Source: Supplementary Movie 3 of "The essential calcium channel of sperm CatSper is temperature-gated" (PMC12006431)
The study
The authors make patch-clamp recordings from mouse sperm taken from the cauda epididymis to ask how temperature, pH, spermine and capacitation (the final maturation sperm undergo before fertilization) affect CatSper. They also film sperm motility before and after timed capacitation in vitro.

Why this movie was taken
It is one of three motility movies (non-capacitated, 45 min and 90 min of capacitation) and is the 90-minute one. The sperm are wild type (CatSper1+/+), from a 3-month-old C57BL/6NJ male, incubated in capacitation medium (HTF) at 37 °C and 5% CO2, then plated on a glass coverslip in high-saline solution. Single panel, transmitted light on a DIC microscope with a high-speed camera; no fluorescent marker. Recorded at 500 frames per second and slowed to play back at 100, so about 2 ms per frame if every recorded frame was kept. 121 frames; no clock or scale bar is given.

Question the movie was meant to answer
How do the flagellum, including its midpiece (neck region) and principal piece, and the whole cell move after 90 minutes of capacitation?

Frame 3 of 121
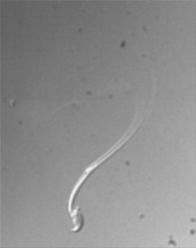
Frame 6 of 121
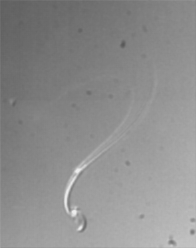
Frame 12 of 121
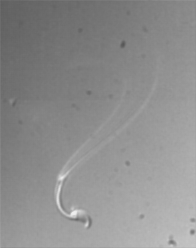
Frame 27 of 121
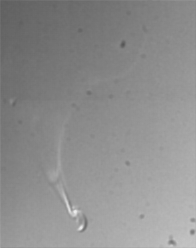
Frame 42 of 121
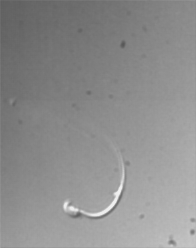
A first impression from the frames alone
The principal piece opens into strands during each anti-hook bend and gathers again during each pro-hook bend. Seen: one trace parts into two, sometimes three, lines beyond the swelling in frames 3-21 and again in 66-86. In frames 42-55 and 110-121 the near part looks like one brighter bundle. At similar orientation the separate lines are each dimmer than the closed bundle (frame 62 against 73), as expected if one bundle divides. Head, midpiece and swelling stay essentially single, so blended exposures are unlikely. Inference: doublets and outer dense fibres have probably splayed from a damaged flagellum that still beats, with bend direction setting whether they lie together. A duplicated tail or an attached filament is possible, but a third line and a fan of wisps make these less likely. Reversible opening at a fixed beat phase is unexplained by the background and could reveal how transverse forces act between the two halves of an axoneme.

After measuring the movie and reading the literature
A beating sperm tail splits and closes rhythmically
In the one mouse sperm shown after 90 minutes of capacitation, the tail beyond the midpiece has come apart into at least two strands that spread during one half of each of the two beats filmed and lie together near their base during the other half, most likely because the tail is damaged and splayed.

This report concerns one sperm filmed for about two beats. No image identifies the strands, and nothing tests what split the tail or what opens it.

Beyond its midpiece, a mouse sperm tail should be a single rod: nine doublet microtubules with outer dense fibres, inside a fibrous sheath. Here the trace divides just past the cytoplasmic droplet into two lines, sometimes three, and the division changes with the beat.

I asked, frame by frame, whether a second line reached a quarter of the brightness of the first at two distances from the droplet. It did so in two unbroken runs, frames 3-22 and 68-88: 30 of 45 frames with the tail swung to the anti-hook side, 11 of 36 in mid-swing, and 0 of 40 on the pro-hook side. Small errors in placing the droplet did not alter this. The same test found one line in 12 of 13 frames of three other sperm, the exception being a neighbour's head.

Three results limit the claim. The 15 anti-hook frames that fail are mainly in the fast return, where the outer strand blurs or fades although it is still seen by eye. Closing is shown only near the base; two faint distal lines remain visible in the closed phase. And because the head presents a different face in the two phases, some of the closing may be overlap in projection.

Exposure artefacts are unlikely: the gap is several times the motion per frame, and the head and midpiece stay single. A splayed single tail is the best explanation. Each strand is dimmer than the closed bundle, and the summed contrast 25 pixels out is similar open and closed; but it drops at 40 pixels, so a duplicated tail is not excluded.

Capacitation is not shown to be the cause. Two of two sperm at 45 minutes have intact tails, while one non-capacitated edge cell may be split; its base is out of frame.

The paper pictures this without describing it. Supplementary Fig. 5c, its representative 90-minute cell, shows the divided tail, but the legend points only to droplets and the midpiece bend. The motion of this cell should therefore not be taken as typical of late capacitation without further cells.

Splitting itself is known. In extracted bull sperm, flagella separate into three strands whose fibres extrude and retract with the beat (PMC4749303). What is left as new is small: a fast, reversible spreading in one mouse sperm that was not deliberately extracted. Filming more cells, then electron microscopy of the same cell, would settle it.

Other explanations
1. Frame blending or motion blur: 2%. Gaps are several times the per-frame motion, the split lasts 20 and 21 successive frames, and head and midpiece stay single. Blur does explain the smeared swelling in f24-30.
2. Two complete principal pieces on one midpiece: 11%. For: two long lines dominate, and the contrast drop at 40 px weakens the argument against it. Against: strand dimness, third line, wisps.
3. Foreign filament, shed sheath or membrane strip, or another tail stuck at the droplet: 9%. Against: lines share the beat and regroup near the base; no second head seen.
4. Hairpin-folded tail: 3%. Distal ends look separate in f22-25.
5. Closing is only overlap in projection as the cell rolls: about 35%, compatible with the splayed-tail explanation. The head shows a different face in the two phases and distal lines do not fully merge. One focal plane cannot test this.

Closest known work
Nearest, opened: PMC4749303, Ishijima 2016. Demembranated bull sperm separate into three distinct strands, attributed to the doublet 3-8 partition; extruded fibres go out and retract repeatedly, in step with the beat. Same: reversible, beat-linked strands in a flagellum that still beats. Different: detergent-extracted bull sperm, loops at the midpiece, 0.18-1.2 Hz. Left as new here: one mouse sperm not deliberately extracted, opening distal to the droplet, about 7.5-8 Hz if a frame is 2 ms; sliding not measured.
PMC8048621 (passages read), Lindemann and Lesich 2021: doublets emerge in bundles from rat, bull and mouse sperm; reviews transverse force in the geometric clutch. No such film in those passages.
PMC7444823 (passages): mouse axoneme-maintenance mutant; no splaying found there.
PMC4759005 (abstract only): splayed flagella described since 1888.
PMC13216213 (abstract only): midpiece-principal piece junction damage after irradiation.
PMC4410089, Ishijima's paper on hyperactivated bull sperm, could not be opened.

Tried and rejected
Frame blending and ghosting (gap versus displacement). Repeated frames (none). Splayed midpiece in f24-28 (smear during fast return). Counting raw peaks without a brightness ratio: rejected because intact cells also give weak side lines and automatic centres gave false doubles at f109 and f112; replaced by the ratio test with hand-placed centres. Column profile for the distal lines (too weak). Conservation of contrast along the whole tail (fails at 40 px). Capacitation as cause (not supported). Older closed-access work on split sperm could not be searched.

